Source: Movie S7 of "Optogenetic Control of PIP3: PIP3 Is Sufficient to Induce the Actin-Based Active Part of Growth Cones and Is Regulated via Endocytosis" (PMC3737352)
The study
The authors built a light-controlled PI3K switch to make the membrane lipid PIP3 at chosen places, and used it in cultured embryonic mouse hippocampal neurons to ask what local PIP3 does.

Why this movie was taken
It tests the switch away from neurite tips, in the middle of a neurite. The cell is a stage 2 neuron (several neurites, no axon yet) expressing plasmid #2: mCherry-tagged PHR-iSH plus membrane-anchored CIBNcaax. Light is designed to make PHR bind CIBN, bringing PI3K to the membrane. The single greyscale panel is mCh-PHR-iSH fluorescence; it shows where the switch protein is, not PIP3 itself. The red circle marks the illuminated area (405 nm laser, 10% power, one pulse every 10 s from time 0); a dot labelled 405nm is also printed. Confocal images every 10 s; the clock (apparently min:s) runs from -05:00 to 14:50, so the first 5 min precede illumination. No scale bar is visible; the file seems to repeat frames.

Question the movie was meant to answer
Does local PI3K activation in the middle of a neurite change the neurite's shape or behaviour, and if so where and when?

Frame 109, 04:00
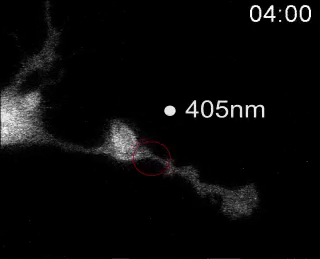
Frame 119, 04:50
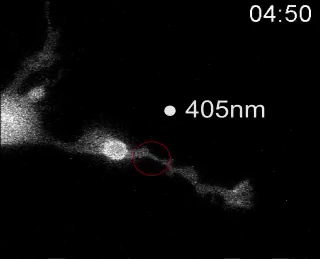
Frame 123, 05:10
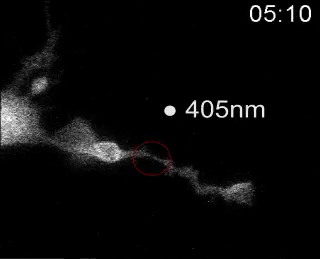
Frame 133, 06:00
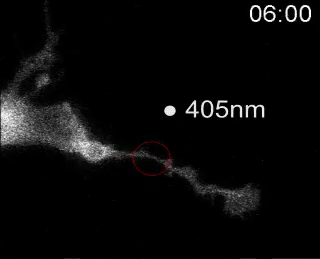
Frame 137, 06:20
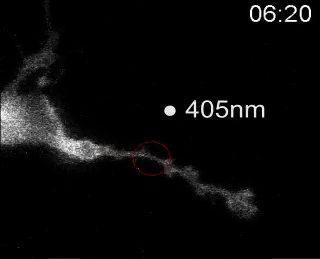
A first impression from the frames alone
The light-associated mid-neurite outgrowth leaves the lit spot and travels toward the soma as a front-rear polarised unit. Seen: after the sheet compacts (04:00-04:40), a new dim lamella spreads only on its somaward side, crosses unlit shaft and reaches the cell body by about 05:40. The rounded body follows more slowly, and the lit shaft behind is left thin. Known: spontaneous actin waves in hippocampal neurites mostly run tipward, and local Rac1 activation can start such waves. Inference: a fixed PI3K spot may have nucleated a self-sustaining wave that ran in the unusual direction. It might be biased somaward by contraction, by the growth cone lying distally, or by a gradient of switch, since the extra probe signal spread toward the soma in the first minute. The background predicts a local response, not one that departs from its stimulus.

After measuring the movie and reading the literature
Light-triggered neurite wave travels back to cell body
In one young neuron lit midway along a branch to switch on PI3K, a thin sheet grew at the spot, condensed, and crawled back to the cell body; the paper already reports this same cell as a backward-moving "wave".

In one young hippocampal neuron, a spot midway along the long neurite was lit to recruit PI3K. The first reader saw the resulting outgrowth leave the spot and travel to the cell body. That is correct for this one event. In 30 pre-light images the shaft between soma and circle never thickened. At 100-110 s a thin sheet rose inside the circle, threw up bright ridges at 3:30-3:40 and condensed just somaward of it. A new dim lamella then spread ahead and met the soma by about 5:40, the bright body trailing; the leading third was dimmer in 17 of 17 images from 200 to 360 s. Signal passed from lit shaft to unlit soma-side shaft, with no matching pulse on the distal side. The front moved at 3 and then 6 um/min.

The tests that would prove the mechanism are missing: light was never stopped, and the file has no actin or PIP3 reporter and no light-only control. The best reading is a PI3K-started, growth-cone-like wave that happened to run backward. Self-sustaining travel is unproven. Several results go against a special somaward bias. A lamella in the same cell began sliding down the upper neurite toward the soma around -0:20 to 0:00, away from the lit spot. The early probe rise was on both sides of the circle and lasted longer distally. No second wave left the circle although light continued, and later the growth cone enlarged back toward the circle.

The source paper reports exactly this event. Lit neurites made protrusions in five neurons (n=10); three moved anterogradely and two retrogradely, this movie being one of the two. The legend says "moved retrogradely", Fig 6B follows this cell, Fig 3D shows a spontaneous retrograde wave, and Fig 10B draws a wave free to go either way. Elsewhere, PA-Rac1 at neurite bases starts waves in 10 of 18 activations (PMC4805541), retrograde waves appear when the soma is treated with CK-666 (PMC13538037), and ordinary waves move at 2-3 um/min (PMC5741660).

What is left is small: a speed, the measured front-rear form, and a possible vacuole. No hole was detected in 0 of 30 pre-light images; one soma hole of about 1.9 um persists in 34 of 34 images from 560 s. But a hole was already in the soma flank at 480 s, before the body merged, so delivery by the wave is not shown. The finding is real, and already published.

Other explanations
1. Coincident spontaneous wave, about 15%. For: in this same cell a lamella on the upper neurite began moving toward the soma at -0:20 to 0:00, reached the soma flank by 0:40 and was gone by about 1:40, so somaward sheets occur without dependence on the lit spot. Against: the mid-neurite sheet began inside the circle, and the paper saw this in 5 of 10 neurons.
2. Spread of activated switch sets the direction, about 10%. Against: the early rise was on both sides of the circle and larger and longer on the distal side.
3. Contraction or retrograde transport hauling a condensed body, about 25% as a contributor. For: compaction at 3:30-4:00 and a trailing body. Against as sole cause: new lamella leads in 17 of 17 images.
4. 405 nm damage or blebbing, about 5%. For: no mid-neurite light-only control found in the passages read. Against: flat spreading lamella, cell motile afterwards; iSH- and PHR-iSH-deleted controls exist for growth cones.
5. Drift, focus or display artefact, under 1%.

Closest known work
Nearest: PMC3737352 (source, opened): same cell, same claim, same direction. Left as new: only speed, polarity measurement and a possible vacuole.
PMC4805541 (opened by passages): PA-Rac1 at the neurite base gave waves in 10 of 18 activations (5 full, 5 partial); differs in Rac1, base site, anterograde direction.
PMC13538037 (opened by passages): retrograde waves from growth cone toward soma in 14/25 neurons with CK-666 at the soma, 1/19 controls; differs in tip origin and drug.
PMC5741660 (opened by passages): waves mainly anterograde at 2-3 um/min; similar speed.
PMC12457675 (opened, search words not matched). PMC5372798, PMC7616836, PMC9635824: seen in search lists only.

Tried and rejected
Whole-column rear-edge tracking failed (pinned by lit shaft and printed label), so no rear speed is claimed. The first half-split of brightness was contaminated by lit shaft; replaced by thirds on the soma side of the circle (its tip edge is clipped at x=133 up to about 260 s). The first dark-spot detector picked cell edges; replaced by hole filling. Fold changes from clipped background replaced by grey levels. S8 rejected as a replicate: Rac1, lit tip, peak already moving before light, LY294002 from 10 min, near saturation. S4-S6 were seen as sampled frames only, so waves between samples could be missed.

